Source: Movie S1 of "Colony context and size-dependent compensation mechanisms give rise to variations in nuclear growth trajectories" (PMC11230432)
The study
The authors film colonies of human induced pluripotent stem (hiPS) cells, line WTC-11, growing as epithelial monolayers on Matrigel-coated glass, and measure the size and shape of single nuclei over about two days.

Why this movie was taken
It is raw data from one of three untreated baseline colonies that differ in starting size. Left: bright-field, one centre slice; blurry dark spots are dust on the plate lid. Right: maximum intensity projection of endogenously tagged mEGFP-lamin B1, a nuclear lamina protein that outlines the nucleus in interphase. Spinning-disk confocal, 20x/0.8 NA, 42 planes every 5 min, day 3 to 5 after plating, no medium change. The printed clock runs from 00:00 to 47:20 h:min; many movie frames are repeats. Scale bar 50 µm. The caption says Medium colony, but the starting area looks nearer that given for the Small colony (Movie S2), so which colony is unsure.

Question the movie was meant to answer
How do the colony and the nuclei in it, including their number, size, shape and arrangement, behave over two days?

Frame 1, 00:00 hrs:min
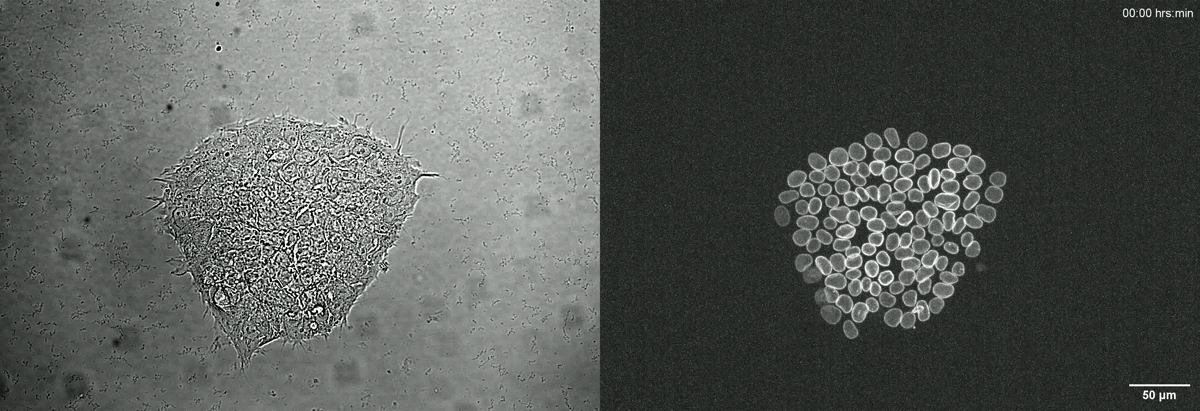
Human iPS cells in this colony form a cohesive epithelial sheet, normally held together by E-cadherin junctions and anchored to Matrigel through integrins. Each interphase nucleus is bounded by a lamina, a filament meshwork under the inner nuclear membrane, which mEGFP-lamin B1 marks. In cycling cells the nucleus grows through interphase, the lamina disperses at mitosis, and it reassembles around each daughter genome. The experiment asks how growth, division and crowding together set nuclear size and shape as an undisturbed colony expands over two days.

The colony is now a compact island of just over a hundred nuclei, about 200 µm across, with open matrix all around. Its border cells extend thin spikes, probably filopodia or retraction fibres gripping the substrate. Many rim nuclei are broad, rounded and faintly outlined, whereas interior nuclei are packed closely with brighter rims. In a maximum projection this fits flatter nuclei in spread edge cells and taller ones inside, though height is not measured here.

Nuclear sizes vary even between neighbours, as expected of an unsynchronised population. A few large nuclei carry bright internal folds, possibly nearing mitosis, and a few hazy, rimless patches at the lower-left edge are probably mitotic cells with dispersed lamin B1.

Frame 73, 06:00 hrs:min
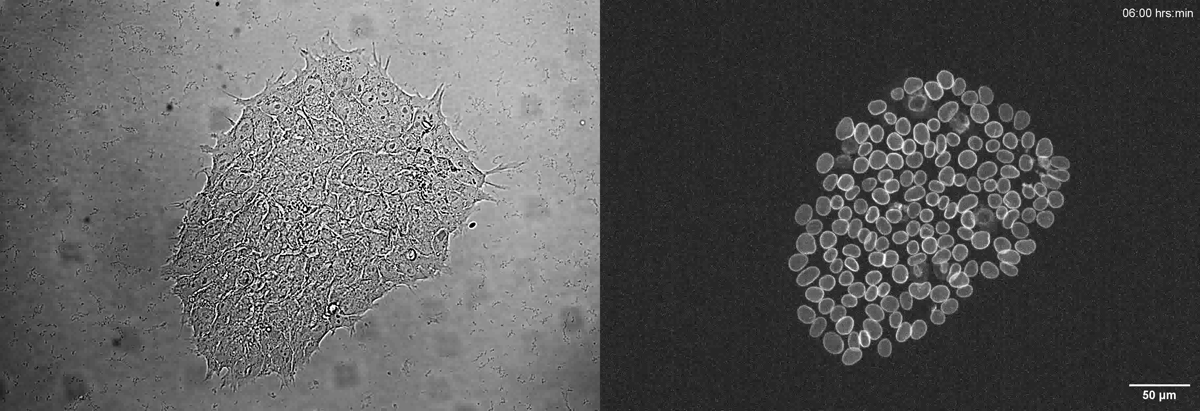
The colony is now spreading faster than it adds nuclei, so its cells share more substrate each. Its territory grows by about 60%, mainly by advancing at the upper and right-hand borders, while the upper-left corner pulled in. Integrin-based traction and actin protrusion at the spiky margin probably drive this, with the cohesive interior stretching behind. Cells near the top have flattened enough to show nuclei and nucleoli in bright-field, and gaps have opened between interior nuclei.

Cells also divide throughout, raising nuclear number by over a third, to about 155. Mitotic cells appear as lamin B1 haze, often around a dark centre where chromosomes probably exclude it, scattered from interior to rim without synchrony. One large interior nucleus became brightly folded by about 01:00 and was replaced by haze by 02:00, supporting the earlier guess that folding precedes mitosis. Small nuclei, some paired, are probably new daughters.

From about 05:30 dark granules and, by 06:00, lamin-positive fragments gather near the right rim, probably the first cluster of dying cells.

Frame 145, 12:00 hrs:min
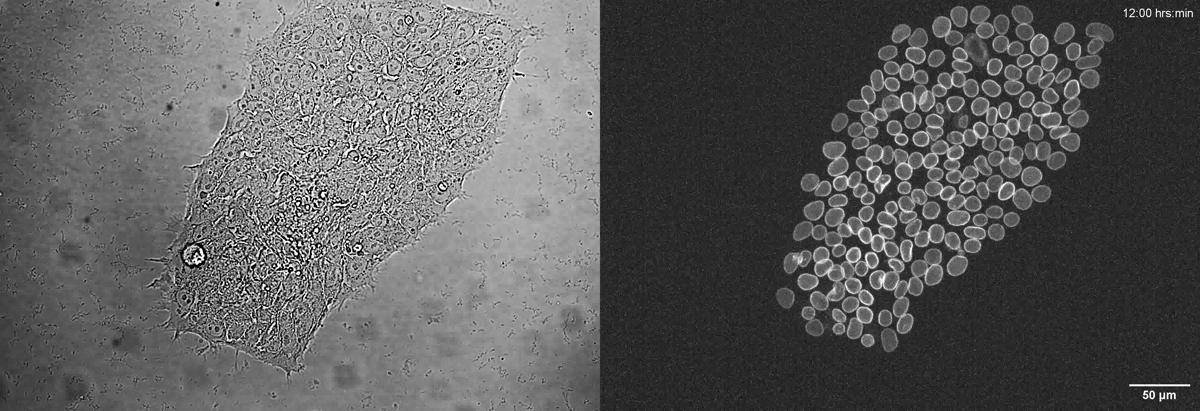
The colony first packs more tightly, then elongates by directional spreading. Until about 08:00 nuclei rise from roughly 155 to 170 with almost no gain in area; then the top border advances until it meets the field limit, as the lower-right flank draws in and the lower end holds roughly still. Unequal edge traction pulling a cohesive sheet probably drives this. Over the whole interval area and nuclear number both rise by about a quarter, so growth is close to balanced.

The cells also differ along this axis. Near the advancing end, nuclei are mostly broader, fainter and more widely spaced, suggesting flatter cells; toward the lower end they overlap more and have brighter rims, suggesting crowding.

Scattered lamin B1 hazes come and go, so asynchronous mitosis continues. Some cells are probably dying in clusters: granules and lamin-positive fragments near the upper right at 07:00 thin out by 12:00, while a second group gathers in the lower interior from about 08:00 and persists for hours. A compact, bright nucleus appears at the lower-left edge by 11:00, beside a refractile round cell at 12:00, suggesting death rather than mitosis. Losses look minor beside division.

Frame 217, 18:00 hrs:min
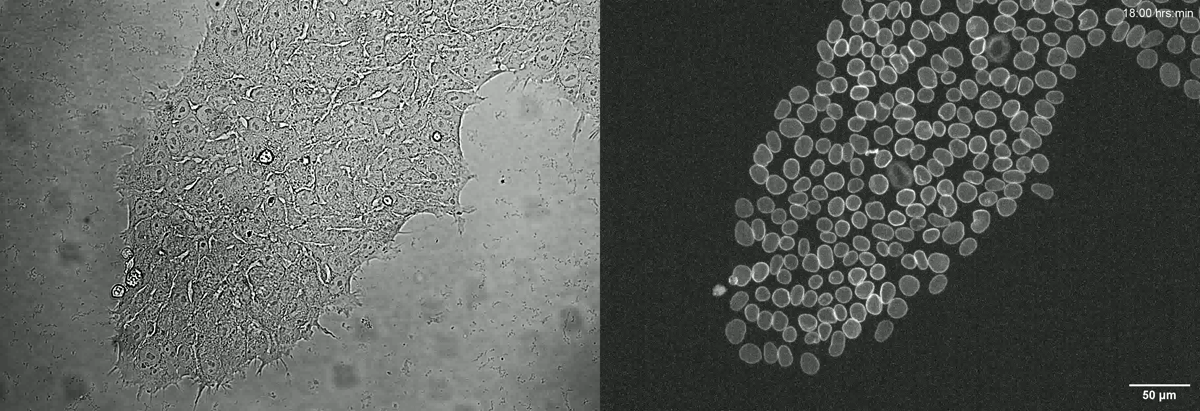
The colony is now broadening as well as lengthening, and its crowded lower end is relaxing. Its area in view grows by about 40% while nuclei rise by about a fifth, to roughly 230. The left border and lower end advance behind spiky margins, and nuclei there overlap less and look rounder and wider, so the earlier contrast along the axis has weakened. Traction at these edges probably pulls the cohesive sheet outward, giving cells more substrate even as division continues.

At the upper right, nuclei enter the field by 15:00, and a continuous sheet bridges to them by 16:00. They may belong to a neighbouring colony or to an arm of this one that left the field. The smooth concave border below the bridge suggests tension along it, perhaps from a contractile actin cable.

Mitotic lamin B1 hazes still come and go, including one stretched along the left rim at 14:00. Deaths occur both inside and at the edge: a compact, lamin-bright body lies in the lower interior by 15:00 and another, beside a refractile body, by 17:30. The refractile cell at the lower left breaks into several bodies by 16:00, and its bright lamin remnants sit outside the nuclear border by 17:00, supporting death followed by extrusion.

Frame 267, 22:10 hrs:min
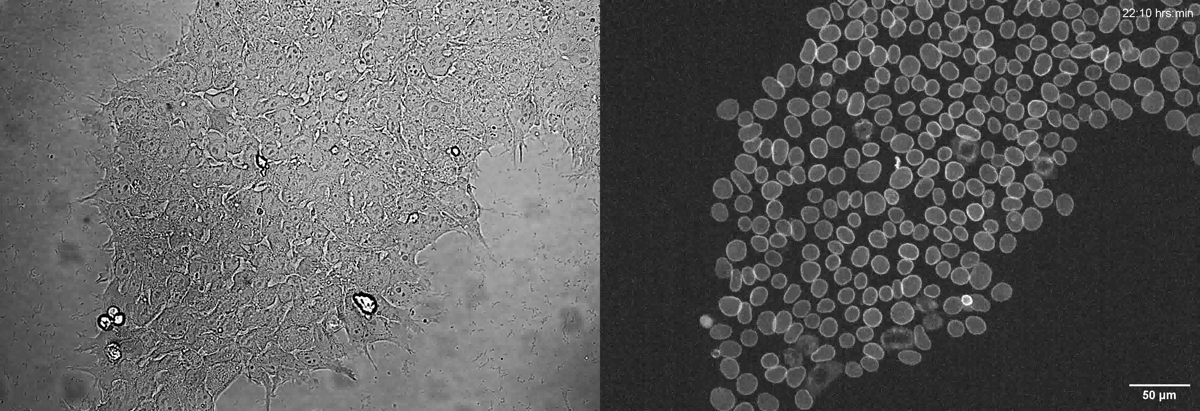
The colony is now widening on all its visible free borders a little faster than division fills it. Visible nuclei increase by nearly a quarter, to about 280, while area increases by about a third, so density falls by nearly a tenth; most nuclei remain smooth ovals with modest gaps. The left border and lower end keep advancing behind spiky protrusions until nuclei reach the lower field limit, so later counts will miss some cells. The upper-right bridge thickens from a thin strand to several rows of nuclei, partly filling the bay beneath it. Advance of its border, probably by protrusion and traction, outweighs any cable tension.

Division stays asynchronous but can cluster: several lamin B1 hazes lie near the lower-right margin at 22:10.

There, a small, intensely lamin-positive ring appears by 20:05 with a refractile body, suggesting a condensed, dying nucleus. Neighbouring rim nuclei persist, so it may have landed from elsewhere. The sheet then advances beneath or around it. In the interior, the lamin-bright remnant seen at 17:30 persists throughout, so clearance of dead material can take hours.

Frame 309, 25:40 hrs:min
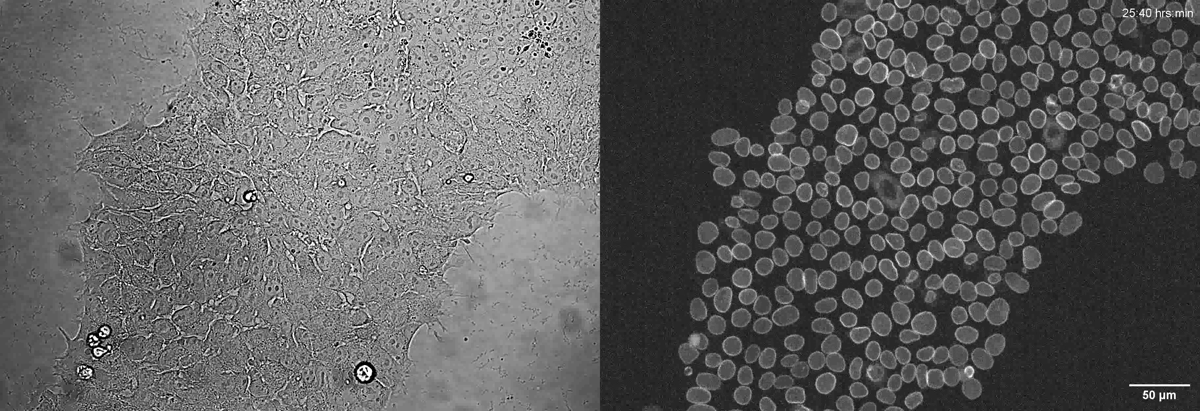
The colony is now shifting its lower half downward and filling its right-hand bay, rather than simply widening. Nuclei at the lower-right margin move about 60 µm and push the lower end out of view, while cells near the upper-left corner move roughly half as far. Meanwhile the bridge's lower border advances. That difference suggests leading-edge traction pulls on the linked sheet. At the upper left, a concave notch forms, probably where pulling from below and adhesion above compete.

Density still looks steady, so cells entering or born in view roughly match those leaving it. The clustered mitoses near the lower-right margin give way to small, rimmed nuclei within about an hour, consistent with lamina reassembly in daughters; new hazes appear elsewhere.

Lamin-positive fragments and dark granules at the upper right from about 23:00 suggest more death. The lower-right refractile body rounds up and travels with its neighbours, so it is attached to the sheet.

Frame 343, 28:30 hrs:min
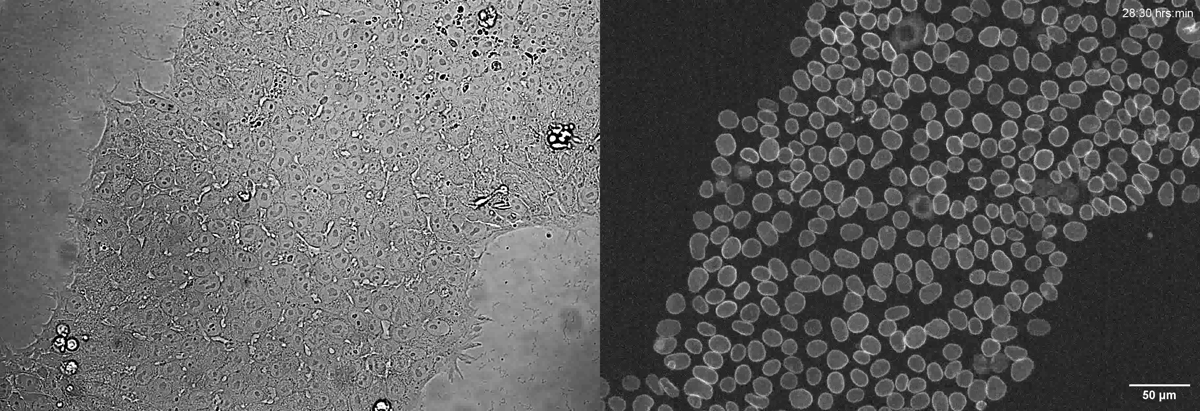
The colony is now advancing along most of its visible free border, with both bays filling. The lower-right margin moves out about 25-30 µm, the bridge's lower border follows, and the upper-left notch becomes shallower, so protrusion and traction outweigh its inward pull. From about 26:00, nuclei enter at the lower left and a sheet continues there; it may be this colony's hidden lower end or a neighbour.

Nuclei in view rise by about 9% and area by about 14%, so spreading slightly outruns division. At the right margin, lamin B1 haze around a dark centre at 26:10 gives way to two small, separated nuclei by 26:35, fitting rapid lamina reassembly in daughters. Nucleoli become clearer across much of the sheet in bright-field, suggesting flattening, though a focus shift could add to this.

Death also continues: a refractile body near the upper right at 26:10 becomes a cluster by 26:35, probably through blebbing, and another appears near the bay by 27:05. Older refractile bodies travel outward with the sheet.

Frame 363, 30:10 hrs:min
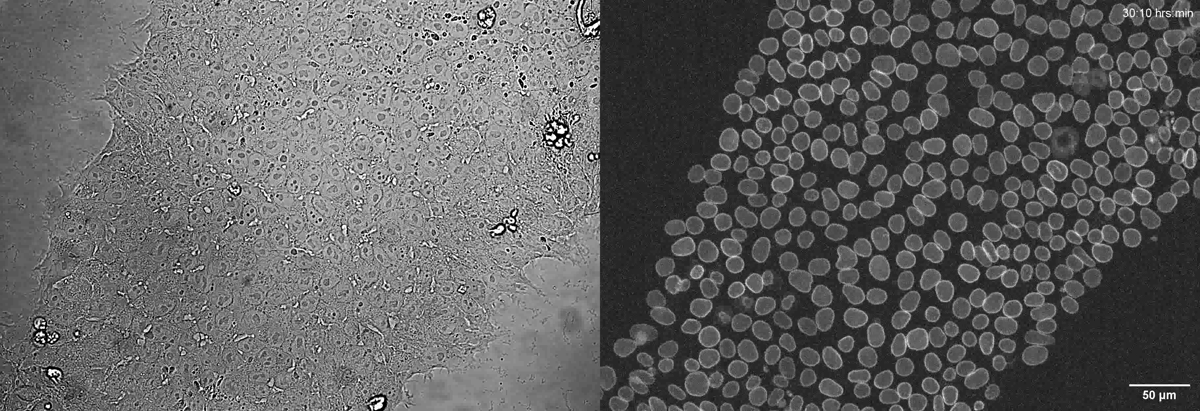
The colony is now smoothing its outline by filling its bays. The right-hand bay becomes an almost straight, ragged border, while the left margin moves out roughly 20-30 µm and its lower gap closes. Most bay-filling comes from the bridge side and the inner corner; the lower-right margin barely advances. Protrusion into open matrix, helped by tension in the linked sheet, probably explains this. Only a short smooth concavity remains at the upper left.

Division adds cells in step with spreading, so nuclear spacing changes little, and several mitoses cluster toward the left side. One haze with a dark centre at 29:20 becomes two blurred bodies by 29:35 and two small, rimmed nuclei by 29:55, fitting chromosome separation followed by lamina reassembly within about 35 minutes. At 29:35 another haze coincides with a rounded bright-field cell, supporting mitotic rounding.

Refractile bodies persist, with lamin-bright fragments beside the upper-right cluster, so dead material remains attached as its neighbours move.

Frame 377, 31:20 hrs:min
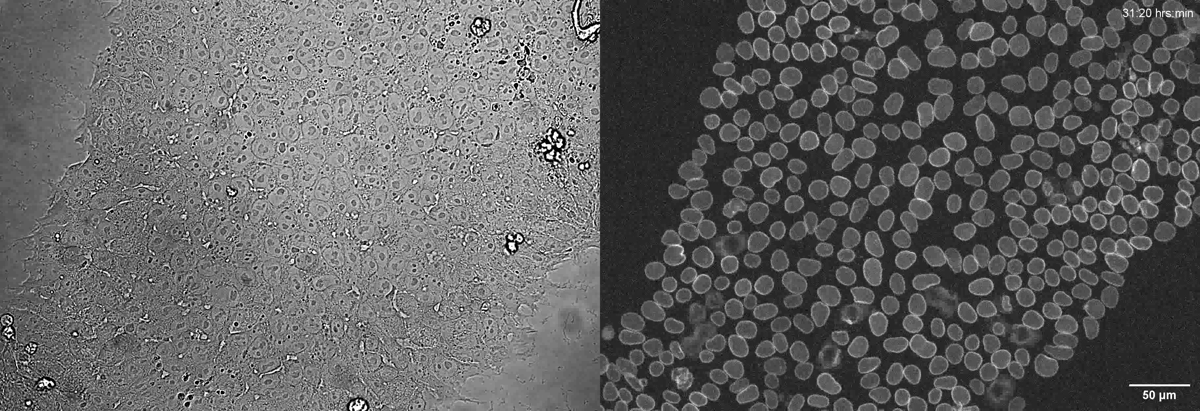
The colony is now dividing in a dense burst across its lower half while its last bay closes, and these divisions show how lamin B1 breaks down and reassembles. Near the lower-right margin, one nucleus develops bright internal folds at 30:45, becomes haze around a dark centre by 30:55, stretches by 31:10 and gives two small daughters by 31:20. A neighbour goes from folds at 31:10 to haze ten minutes later. This strengthens the earlier guess that this folding precedes mitosis. In other cells, dynein pulls the envelope inward near centrosomes and CDK1 phosphorylates lamins, probably causing this sequence.

The upper-left concavity gives way to a ragged border by about 30:55, so protrusion there outweighs inward tension. At the lower right, rim nuclei move about 15-20 µm and the sheet edge stays roughly 20 µm ahead of them, so border cells carry their nuclei forward rather than only extending lamellae. Area grows by about 6% while the number of intact nuclei stays flat, partly because many cells are in mitosis at once, so the sheet thins slightly. Lamin-bright fragments persist around the upper-right refractile cluster, and granules gather near the top by 31:05, probably more death.

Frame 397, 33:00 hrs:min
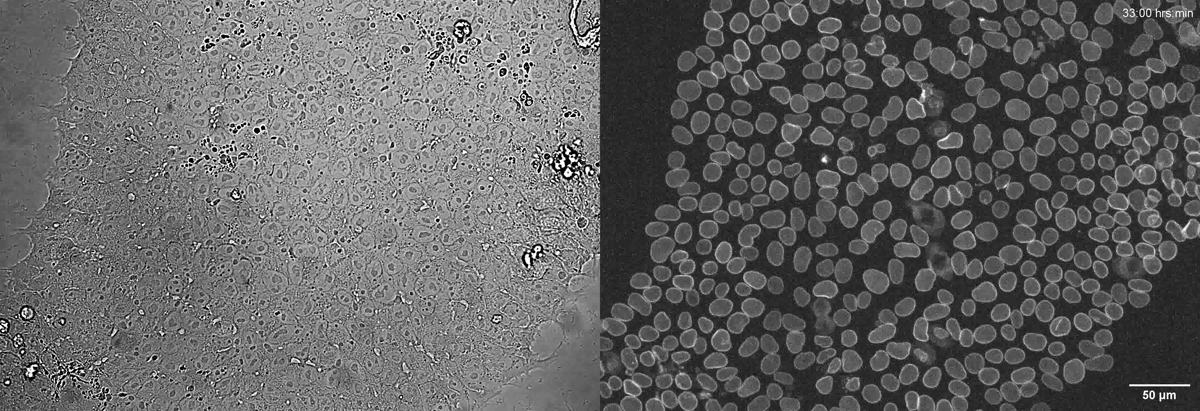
The colony is now stretching outward to both sides at similar rates while cells continue to die in its interior. Rim nuclei move about 20 µm outward on the left and at the lower right. At the left the border advances as broad, scalloped lobes, probably lamellipodia; on both sides it stays a steady 15-20 µm ahead of the nuclei, which therefore keep pace. Attached debris travels in opposite directions, left in the upper part and rightward and downward at the right, as expected if traction at both edges pulls one linked sheet.

New deaths appear deep inside: granules collect near the top centre and left of centre by about 31:55-32:10, the latter beside a compact lamin-bright remnant, and more gather at the lower left by 32:45. This suggests apoptotic fragmentation; ageing medium may contribute, but the movie cannot test that.

The mitotic burst eases into scattered divisions. Near the lower-right margin, the haze formed at 31:20 stretches by 31:35 and yields small, rimmed nuclei by 31:55, while another cell divides near the right edge at 32:10-32:45. Nuclei and area each rise by about 6-7%, so division offsets spreading and loss.

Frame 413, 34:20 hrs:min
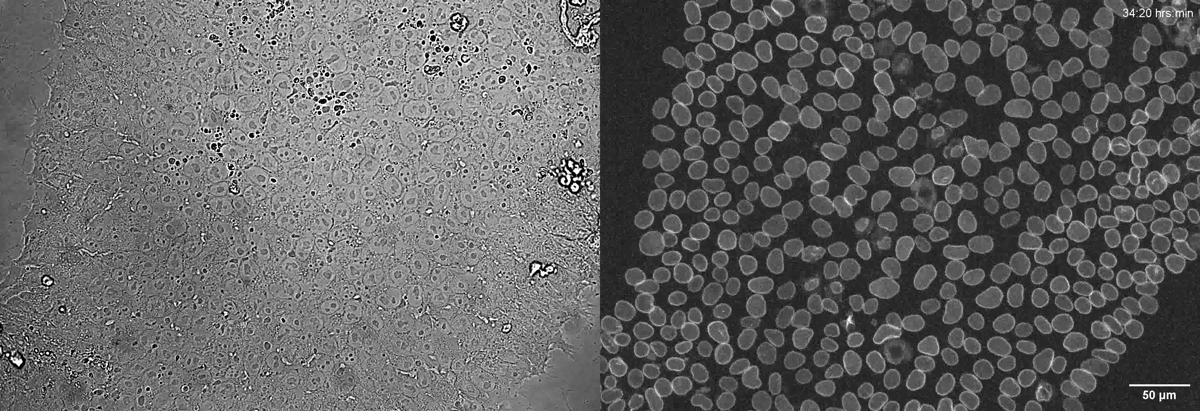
The colony is still stretching toward opposite open borders, with rim nuclei and edge moving together, while division replenishes the interior. The upper-left border and its nuclei advance about 10-20 µm, as do the rim nuclei at the lower right. The strip of cytoplasm ahead of the nuclei keeps its width, about 15 µm at the left and 20 µm at the lower right, as expected if border cells crawl as whole cells, probably through actin protrusion and integrin traction. Nuclear spacing changes little.

Two divisions left of centre show different lead-ins. One indented nucleus becomes brightly folded by 33:15, haze around a dark centre by 33:25 and small daughter nuclei by about 33:55-34:05. Another stays kidney-shaped for at least 40 minutes before dispersing its lamina by 33:55, so indentation can long precede breakdown, though it need not predict division.

The compact lamin-bright remnant nearby fades after 33:40 and is nearly gone by 34:20. Neighbours may have engulfed and degraded it, but fragmentation or detachment could also explain the loss. Other debris persists, so clearance is uneven.

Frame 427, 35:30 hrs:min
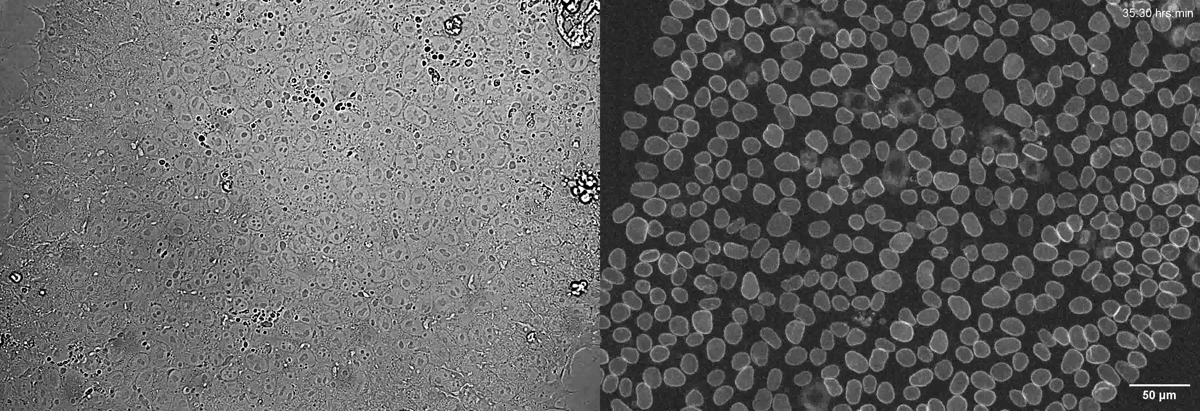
The colony is still being pulled apart between its two open borders, and a fresh cluster of divisions in its upper and central interior replenishes the stretched sheet. Rim nuclei advance roughly 15-25 µm on both sides and attached debris moves left or right with its neighbours, while debris near the top centre barely shifts, consistent with opposing edge traction. Much of the left margin is now out of view, so later edge measurements will be incomplete. Nuclear spacing stays similar.

Several lamin B1 hazes appear together by 35:30. Near the lower-right margin, a large, smooth nucleus at 34:55 is breaking down by 35:05, becomes haze around a dark centre by 35:20 and two small blurred bodies by 35:30. Its folding stage must be brief, whereas a creased nucleus near the right edge persists throughout, so creases alone do not mean that breakdown is imminent.

Lower in the interior, a compact lamin-bright body breaks into specks as granules gather there, probably apoptotic fragmentation.

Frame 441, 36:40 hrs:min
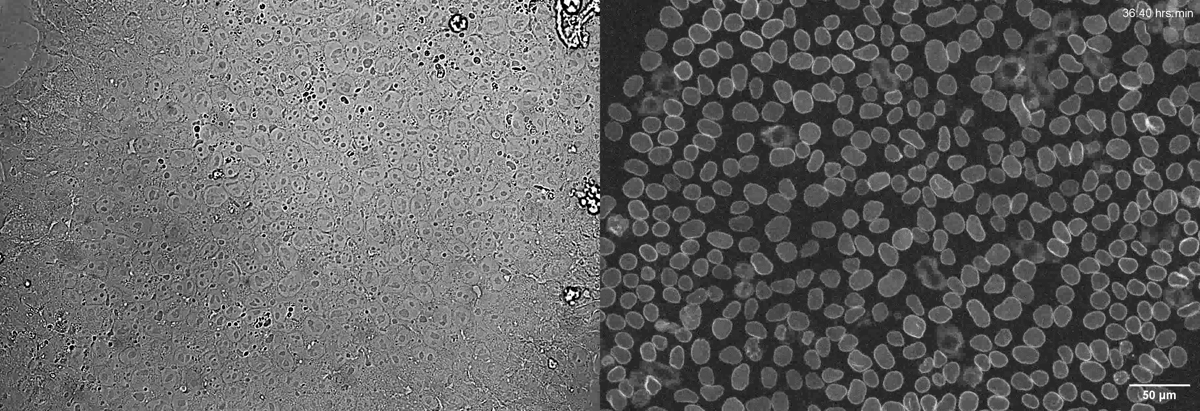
The colony is now occupying almost the whole field, and most of its visible change comes from a continuing wave of division. Bright-field texture reaches the lower-right corner, leaving open matrix only at the upper left, where rim nuclei advance roughly 10-15 µm. Nuclear spacing stays similar, but cells leaving view now hide true colony growth.

The mitoses clustered at 35:30 resolve quickly: hazes toward the lower right become small nuclei by 35:40, and new hazes gather at the upper right by 36:40. Near the lower-right margin, a creased nucleus rounds up by 35:40, crumples by 35:55, becomes haze around a dark centre by 36:05 and yields two small bodies by 36:30. Its neighbours barely rearrange, so division stays local. In a row of touching nuclei nearby, one smooth at 36:15 is brightly crumpled at 36:25 and haze by 36:30, so the folding stage can last ten minutes or less. The persistent creased nucleus near the right edge stays undivided, so a stable crease differs from this abrupt crumpling.

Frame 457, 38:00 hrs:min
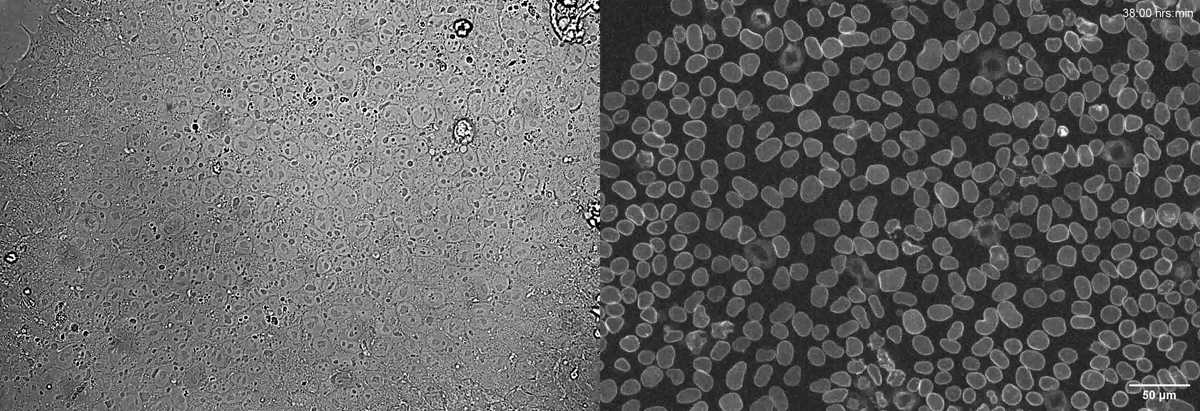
The colony is now mainly turning over cells within an almost continuous sheet, with divisions outnumbering visible deaths. The mitotic cluster at the upper right resolves into small nuclei by about 37:05-37:20, while new lamin B1 hazes appear lower down; intact nuclei in view rise by about 7%. Attached debris at the right leaves view, so outward pull probably persists there; the upper-left border barely changes.

Two cells toward the lower right enter mitosis differently. One nucleus, smooth at 37:05, is crumpled at 37:20, haze around a dark centre at 37:35, stretched at 37:45 and small daughters by 38:00. Another, near the right edge, is creased from 36:40, brightens sharply at 37:05 and divides by 37:45. The large, long-lived creased nucleus nearby becomes rounder, with bright central folds from about 37:15, but its rim stays intact to 38:00. Abrupt crumpling therefore marks imminent breakdown, whereas slower folding leaves the timing open.

In the upper-right interior, a refractile, blebbed cell with a compact, intense lamin B1 body appears by 37:35 and rounds by 38:00, probably apoptotic nuclear collapse and extrusion.

